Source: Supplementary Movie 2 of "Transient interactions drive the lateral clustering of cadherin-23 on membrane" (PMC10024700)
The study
The authors ask what kind of interactions bring molecules of cadherin-23 (Cdh23), a long adhesion protein with 27 extracellular (EC) domains, together side by side. They work with purified protein in solution, protein on artificial lipid vesicles, and cultured cells.

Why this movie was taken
It belongs to the in-solution part, which tests the physical nature of the droplets that purified Cdh23 forms. There are no cells: the round objects are protein droplets in buffer in a homemade chamber. The protein is most likely the whole extracellular region (EC1-27) with a C-terminal eGFP tag, but the movie's caption does not name the construct. It is a single bright-field view, so grey levels show optical contrast, not fluorescence, and overall image brightness is not a readout. The general droplet method uses a 40x objective; the exact protein and salt concentrations for this movie are not given. No clock or scale bar is visible in the supplied frames, and the frame interval is not stated.

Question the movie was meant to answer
How do the droplets behave over time, in shape, size and contact with one another, and are they more like a liquid or a solid?

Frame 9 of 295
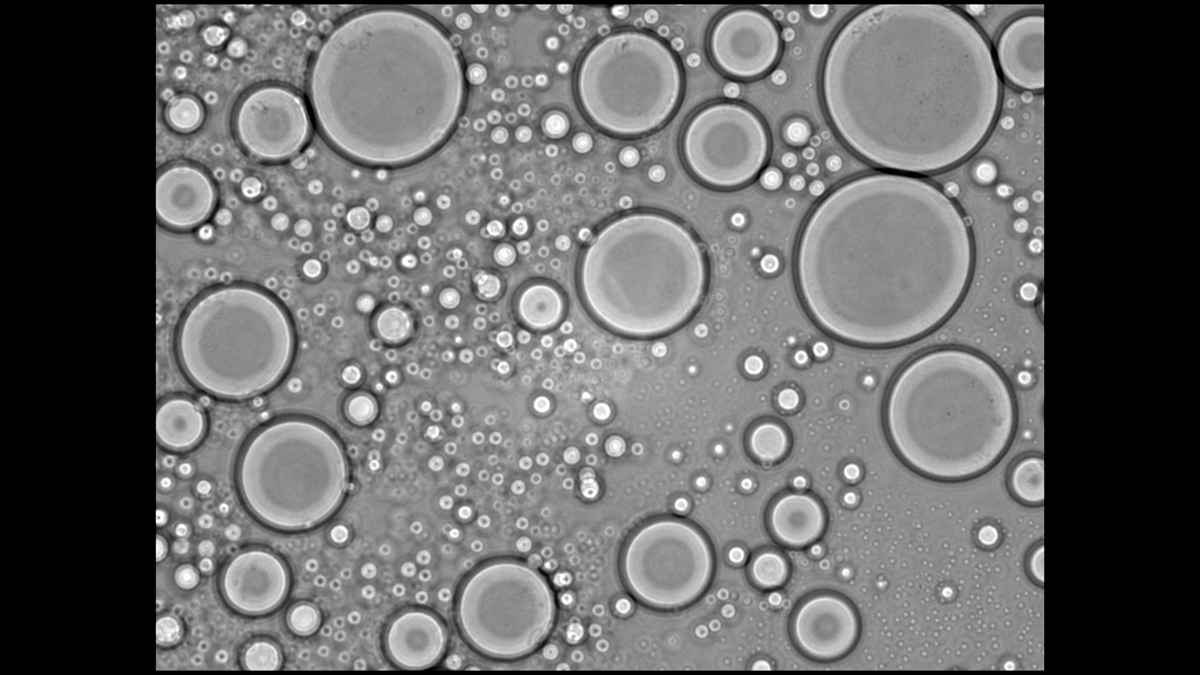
Purified cadherin-23 has separated from buffer into protein-rich droplets, leaving a more dilute solution around them; the droplets show up because concentrated protein bends light more than buffer does. In cells, Cdh23 is a long, calcium-binding adhesion protein whose tips pair across cell junctions and, with protocadherin-15, form the tip links of hair cells. Here there is no membrane or cytoskeleton, so whatever holds the molecules together must lie in the protein and its solution. Many weak lateral contacts along the chain of EC domains are a plausible cohesive force, but a still image cannot identify them.

Separation is already well advanced. Droplets range from tiny specks to bodies many times wider, and nearly all have smooth, circular outlines, as expected if surface tension shapes a fluid; irregular, branched clumps would have suggested solid aggregates. The wide size range probably reflects earlier merging, perhaps with growth from dissolved protein. The two largest droplets meet at a narrow, dark boundary yet remain separate, and the lower one is slightly out of round, possibly from a recent merger. Overlap at different heights could mimic contact. The test is whether touching droplets fuse and relax into one sphere, as liquids do, or stay stuck as solids would.

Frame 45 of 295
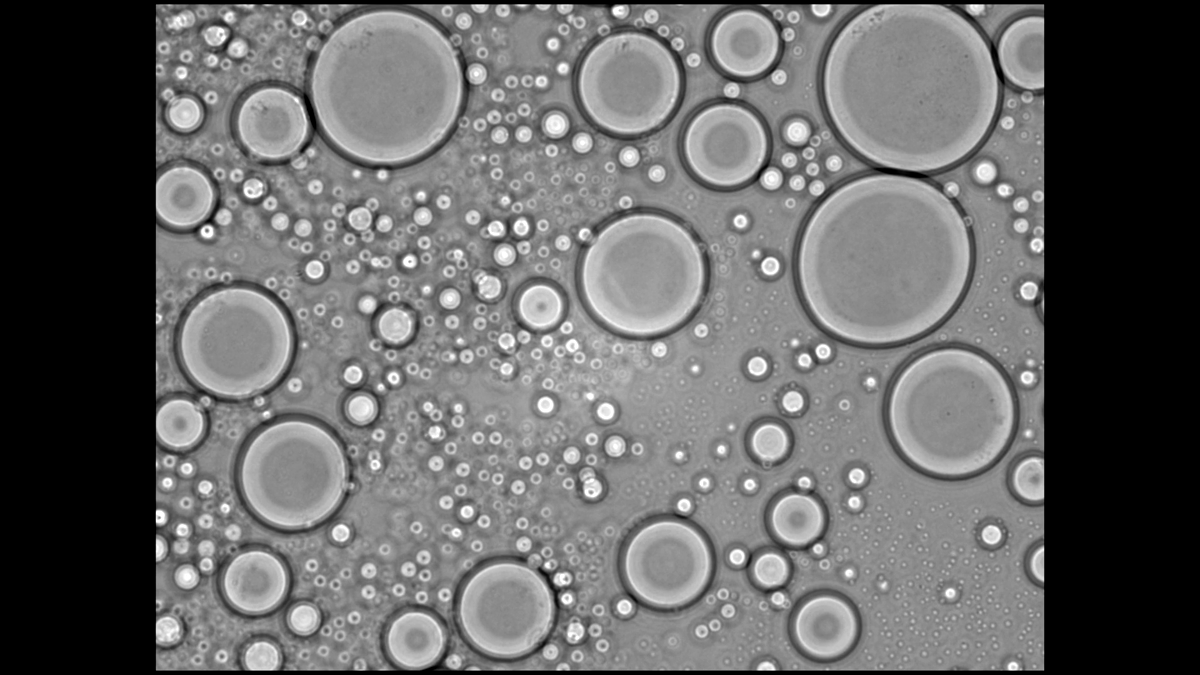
The protein droplets neither fuse nor visibly grow over this interval; the main change is slow transport. Many of the mid-sized small droplets in the centre and right of the field creep the same way by less than their own width, while most large droplets and the faintest small rings stay put. A shared direction points to weak flow in the chamber rather than Brownian motion, which would scatter them. The stationary ones are probably resting on or stuck to the glass. The large droplet below the giant pair also edges slightly toward it, but a gap remains.

The giant pair still keeps its dark boundary. That doesn't make them solid: a thin buffer film between them can delay fusion, and they may only overlap in depth. The lower one keeps its slightly uneven outline, which weakens my suggestion of a recent merger, since a freely flowing droplet should be rounding up. Adhesion to the glass or slow, viscous relaxation could explain it, and the unknown frame interval prevents a choice.

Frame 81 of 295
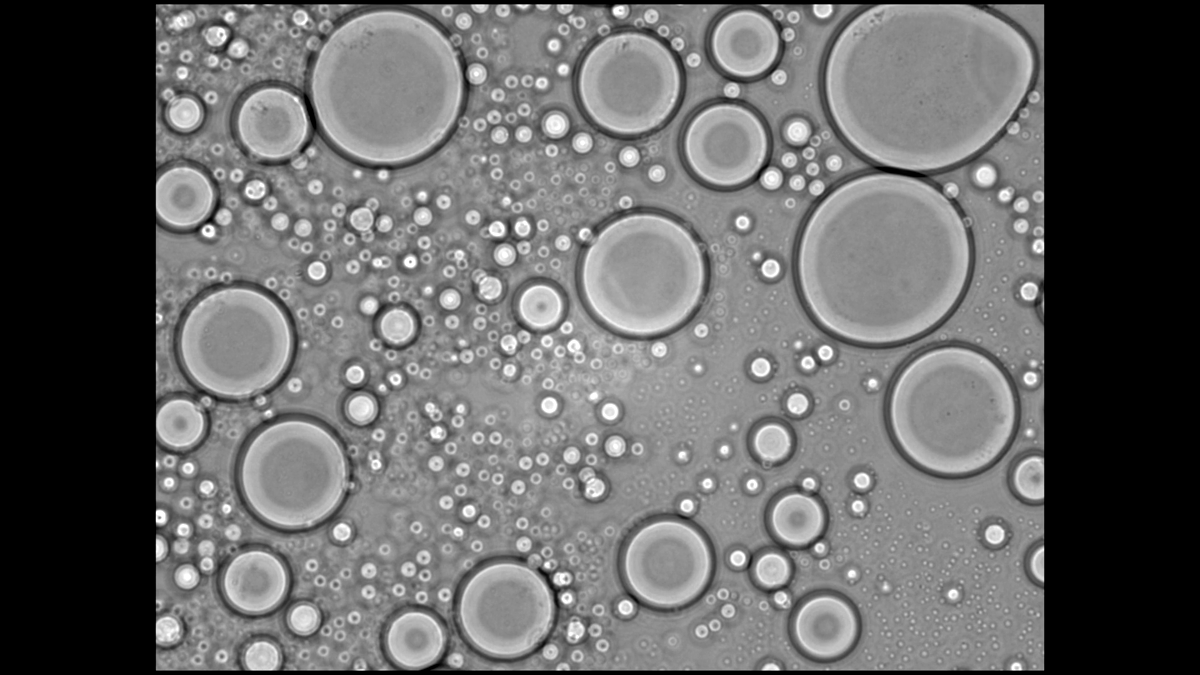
Two Cdh23 droplets have fused, and their behaviour is that of a liquid. The upper giant and the smaller neighbour on its outer side, cut off by the field edge, stay separate at first. Then their dark boundary gives way to an open neck, the neck's concave flanks fill out, and the pair becomes one egg-shaped body whose narrow end is still pulling in. Surface tension probably drives this: the buffer film between them ruptures, and protein flows to reduce the surface area. Molecules must therefore be able to slip past one another, as short-lived, multivalent contacts would allow; rigid aggregates would have kept their outlines. The merged body is not yet round, and a faint arc persists inside it, perhaps an uneven surface or a trace of contact with the glass.

The lower giant still hasn't fused with the upper one, nor rounded up, so apparent contact alone isn't enough; an intact film, separation in depth or pinning could each hold it back. Small droplets continue their slow drift.

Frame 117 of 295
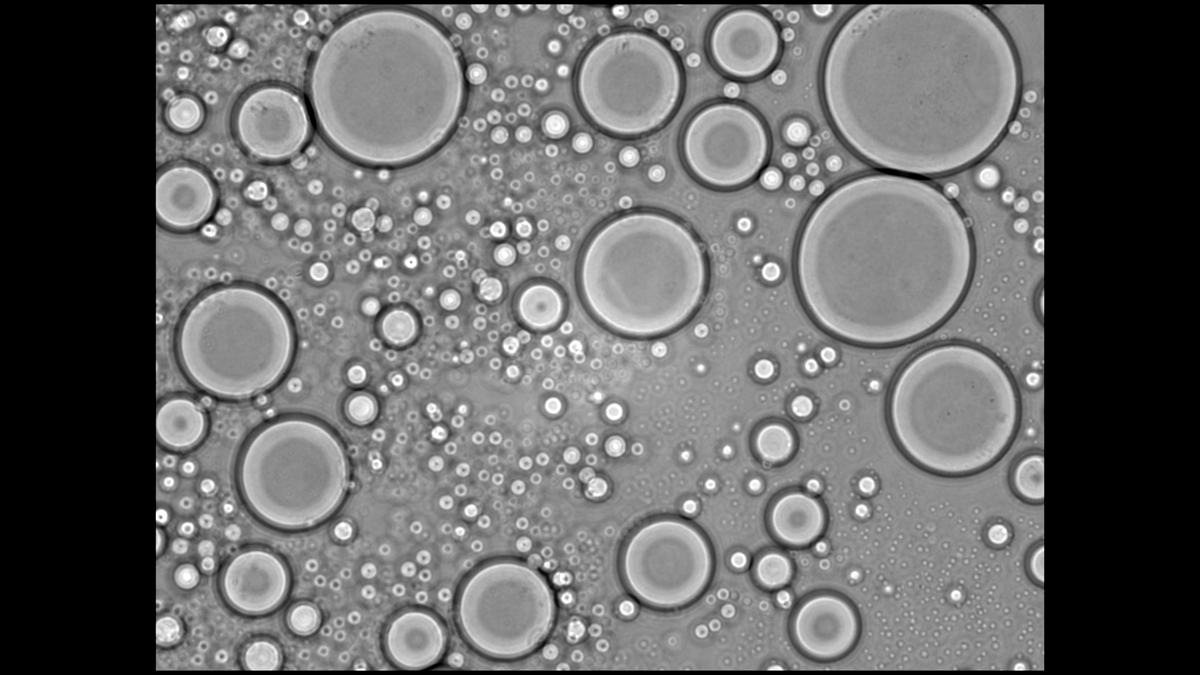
The fused Cdh23 droplet completes most of its relaxation, which strengthens the case for a liquid. Its narrow end retracts, quickly at first and then more slowly, while its flank beside the lower giant swells slightly, until the visible outline is almost circular. Surface tension probably drives protein from the sharply curved tip into the broader body; as curvature evens out, so does the driving pressure, which explains the slowing. The internal arc fades as the tip pulls in, so it was a passing trace of the merger, perhaps at the glass, rather than a lasting internal boundary.

Two smaller fusions probably occur at about the same time. At the outer edge of the field, a small droplet disappears as the partly hidden larger one beside it reaches toward its place. A bright small droplet perched on the rim of the large central droplet also disappears, and the rim closes smoothly across the spot, as if its protein had spread into the larger body. The central droplet, which neither moves nor changes shape, is therefore probably fluid too.

The giant pair still keeps its dark boundary, even though the upper one has bulged toward its neighbour. Liquid droplets can therefore sit in apparent contact without merging, either behind a persistent buffer film or at different depths.

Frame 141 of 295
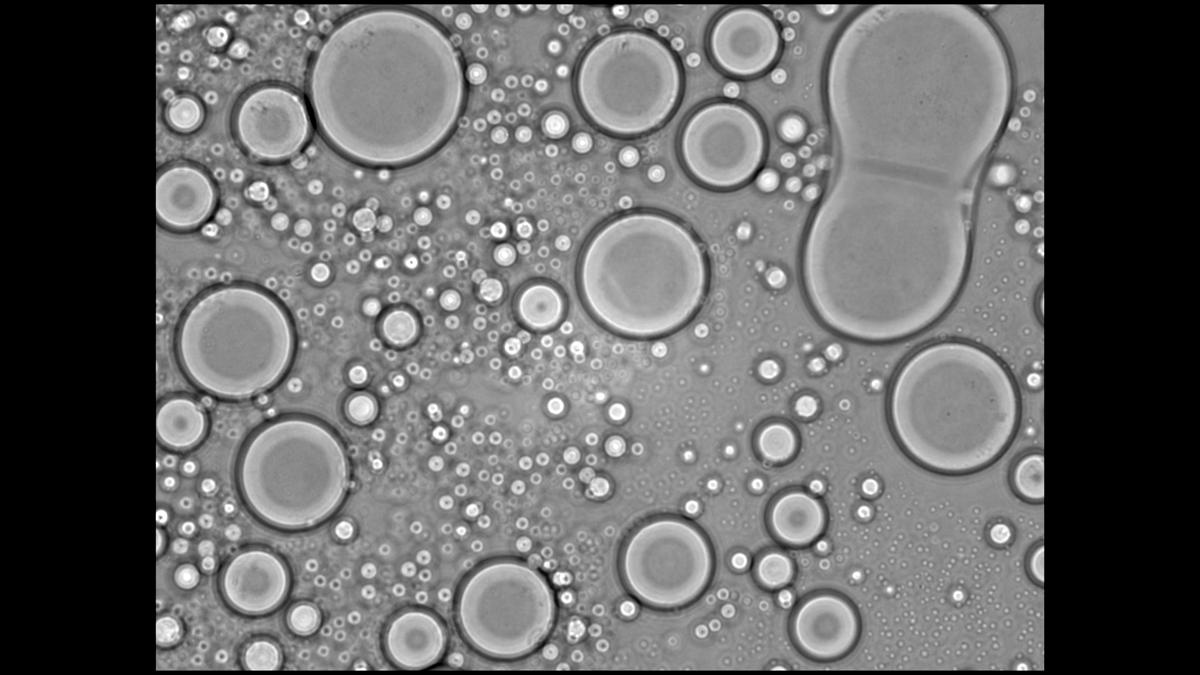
The two giant Cdh23 droplets have fused, so even the lower, slightly uneven one is fluid. They keep their dark boundary until it abruptly gives way to a broad neck, which then widens more slowly. A long wait followed by rapid opening fits a thin buffer film that drained and then ruptured, though the moment of rupture falls in a blended image and can't be timed. This makes my earlier alternative, that the pair merely overlapped at different depths, unlikely.

Both lobes narrow and the lower one's far end retracts as the neck fills, so protein is moving from the rounded ends into the concave waist. Surface tension is the likely driver, with viscosity slowing it. Small droplets around the waist shift, probably pushed by displaced buffer or the advancing flanks. A dark band still crosses the neck. It may be a groove in the surface or a trace on the glass, and if this body behaves like the previous merger, it should fade as the pair rounds up.

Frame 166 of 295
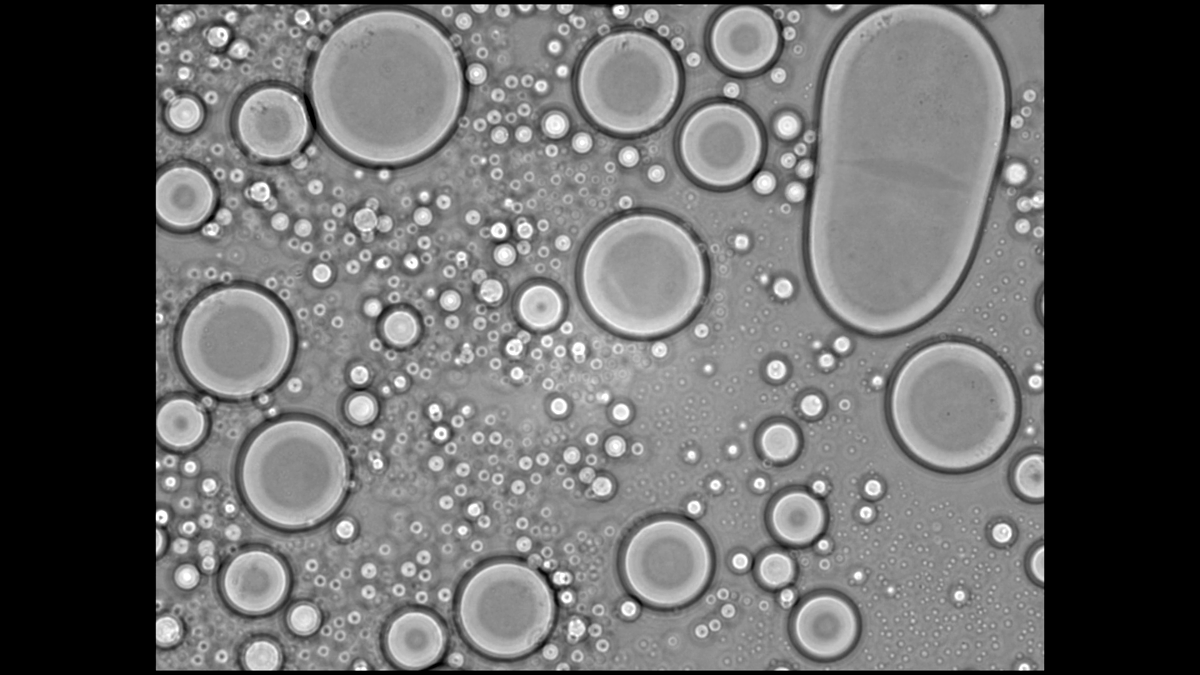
The giant fused Cdh23 droplet is rounding up. Its waist fills until the peanut becomes a tapered capsule, quickly at first and then more slowly, while its lower end draws in and the far end of the upper lobe begins to come into view. As curvature evens out along the surface, the pressure driving protein toward the waist probably falls, so the flow slows. It is still well short of round, as expected for a larger fluid body, which must move protein farther than the earlier merger did.

The dark band thins into a faint lens and retreats from the flanks, supporting a passing trace of the merger, either a surface groove or a mark near the glass, over a lasting solid boundary.

As the waist widens, nearby small droplets are pushed together. On its inner side two pairs in turn are each replaced by one larger, brighter droplet, probably fusing after being crowded. On its outer side two small droplets on the lower lobe's rim vanish as the advancing edge passes them; they were probably absorbed, though they may be hidden beneath it. The other large droplets hardly change in size, so coalescence, rather than exchange through solution, dominates visible coarsening here.

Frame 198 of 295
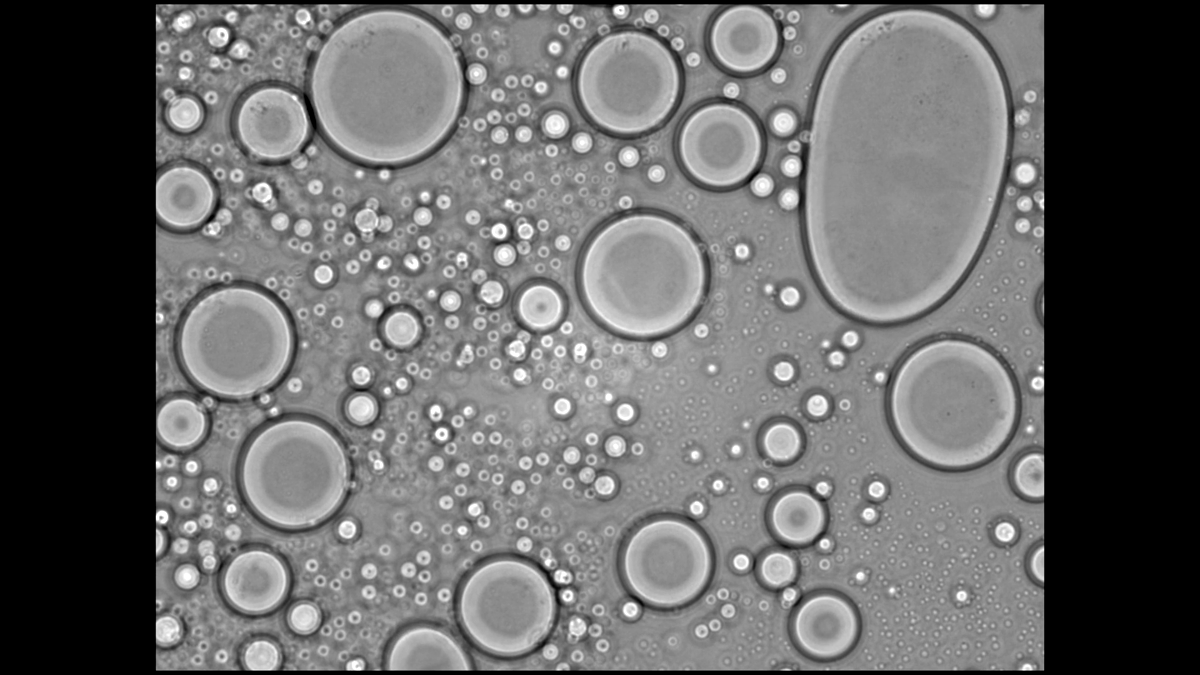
The giant Cdh23 droplet keeps rounding up, more slowly now: its length shrinks, its middle broadens and the capsule becomes a tapered oval. The curvature differences that drive the flow are probably smaller. The internal band fades almost completely as the body widens, so it was not a lasting solid boundary.

A quicker fusion occurs at the lower field edge. A mid-sized droplet abruptly shifts outward, lengthens into a tilted oval, then becomes a larger, smoothly rounded body, probably after merging with a partner mostly outside the field. It seems to regain its rounded outline well before the giant does. That fits surface tension working against viscosity, in which relaxation time grows with size, although its hidden part prevents a measurement.

Small droplets keep being consumed. Beside the giant's widening flank two become one brighter droplet, probably another fusion promoted by crowding. A faint one on the rim of the large droplet next to the lower-edge merger disappears just after it, and the rim closes across its place, so it was probably absorbed. Most other large droplets hold their size, so visible growth still comes from mergers.

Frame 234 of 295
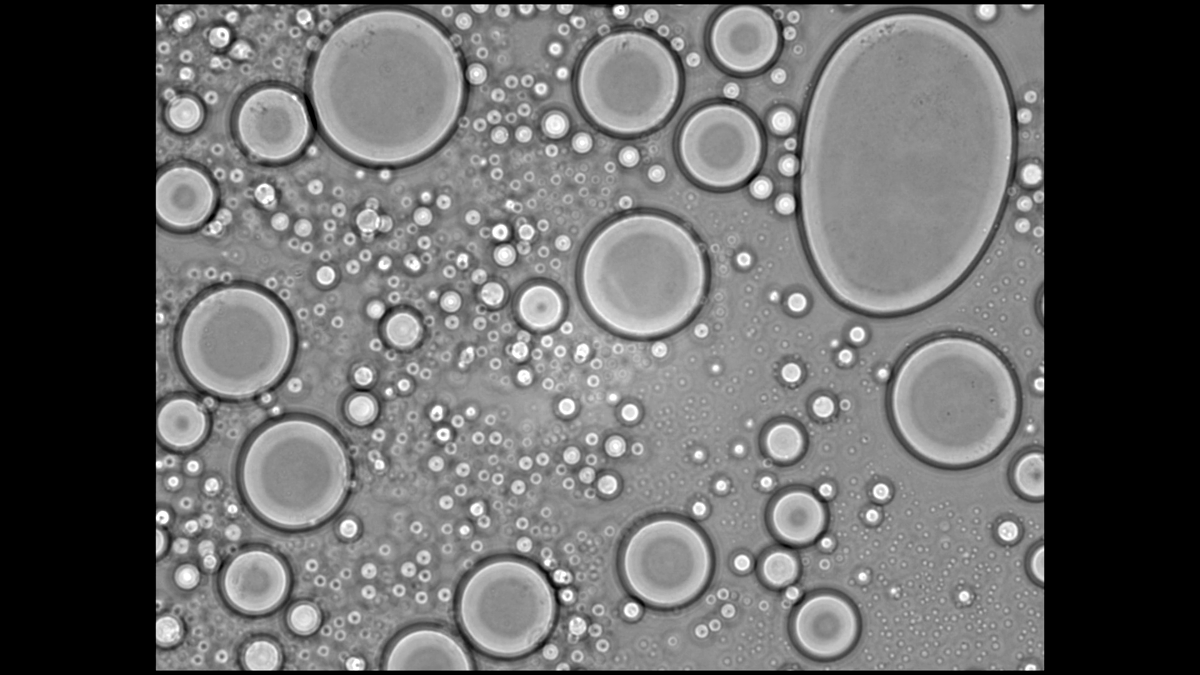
The giant Cdh23 droplet is still relaxing as a viscous liquid. It shortens and broadens by a similar fraction, about 5% each, so protein is being redistributed within it rather than added. The change is gradual throughout, and the droplet remains clearly oval. Both ends draw in, but the narrower lower end retracts more than twice as far as the upper. Higher curvature, and so higher pressure, at the narrow end probably explains this, though partial grip on the glass at the upper end could contribute.

Buffer seems to move with the shape change. Small droplets beside the widening flanks are nudged outward, while a pair below the retracting end edges toward the space it vacates, on top of the continuing drift. Displaced buffer is probably flowing from the flanks toward that end.

Two small droplets are probably absorbed. A faint one overlapping the giant's inner edge disappears early on. Another, on the rim of the smaller member of the upper-left pair, fades out and leaves a smooth rim, which suggests that this member is fluid although it has not fused with its large neighbour. Other droplets crowded along the giant's flank remain separate even where its edge overlaps them, so crowding alone does not guarantee merging; surviving buffer films or different depths could explain it. The other large droplets hold their size.

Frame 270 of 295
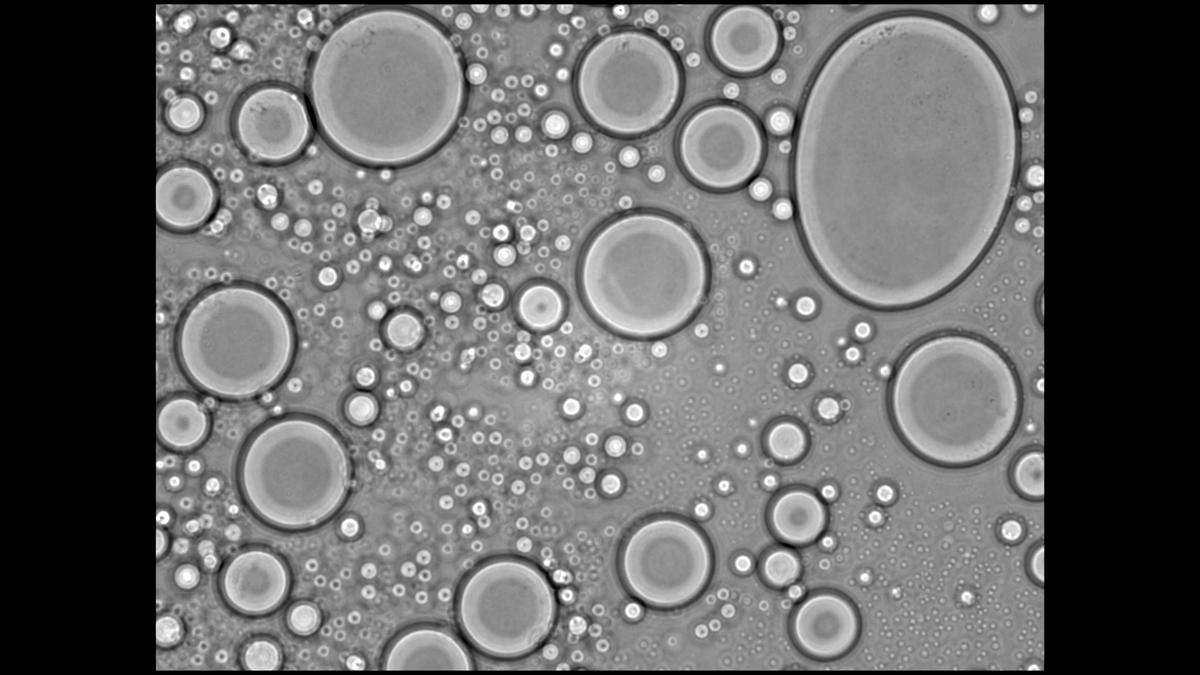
The giant Cdh23 droplet appears to absorb one of the small droplets crowded along its inner flank. This droplet, already overlapping the giant's edge, vanishes abruptly while its neighbours remain distinct and no larger. Fusion is the likeliest explanation: the last buffer film ruptured and the protein spread into the giant, adding too little to alter its outline visibly. Slipping under the giant or out of focus is less likely, given how suddenly it disappears without sliding away. Crowding can therefore end in fusion after a delay, and the surviving neighbours show how variable that delay is.

The giant keeps rounding up steadily, shortening and broadening by similar small fractions. The lower end still retracts about twice as far as the upper, and both move more slowly than before. The outline remains oval, as expected of a large viscous fluid whose driving curvature differences are shrinking. The other large droplets hold their size, and small ones continue their slow drift.

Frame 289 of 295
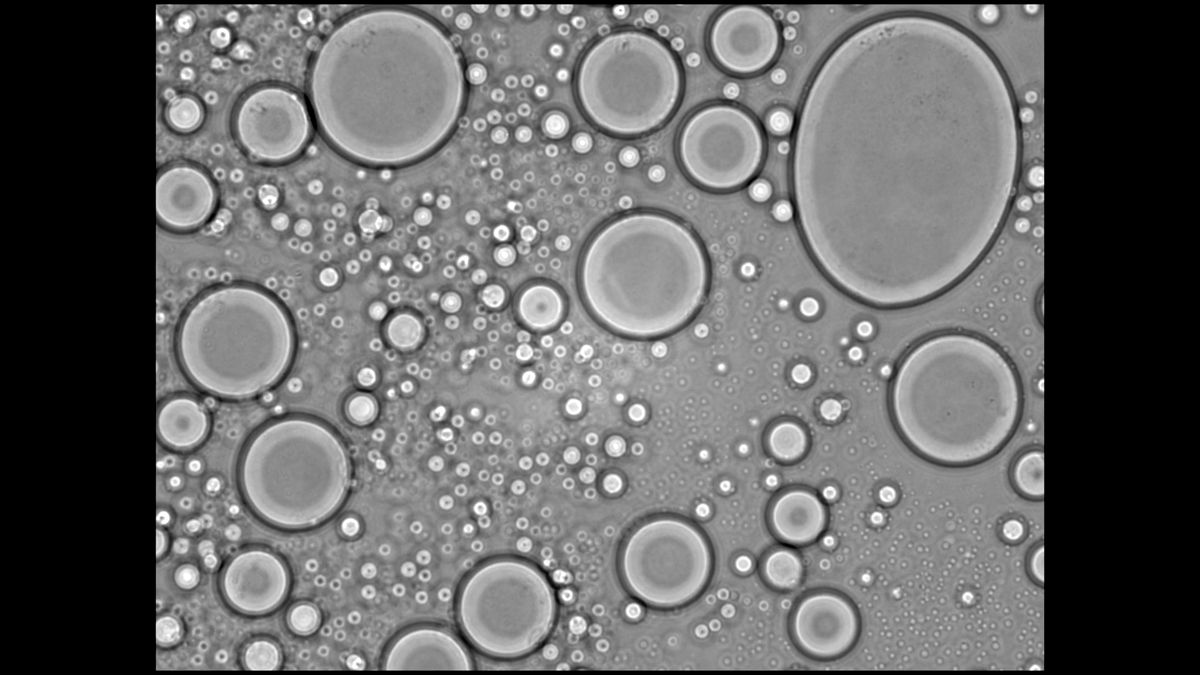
A small Cdh23 droplet wedged between two larger ones near the lower edge of the field is probably absorbed by one of them. It holds its place at first, then disappears quickly, leaving a gap, while the two larger droplets stay separate. The upper neighbour is the likelier recipient, because its rim blurs on the side where the small droplet sat, but the added volume is too small to confirm this. The short fade is how blended images would show an abrupt fusion, and loss from focus isn't fully excluded.

The giant droplet barely changes: its lower end retracts a trace further and its flanks widen by a similarly tiny amount, so it remains clearly oval, about 1.3 times as long as wide. This slow tail fits a viscous liquid with little curvature difference left to drive it. Together, fusion and rounding support fluid droplets in which Cdh23 molecules can rearrange, but without time and length scales they cannot give viscosity, nor identify the contacts holding the protein together.

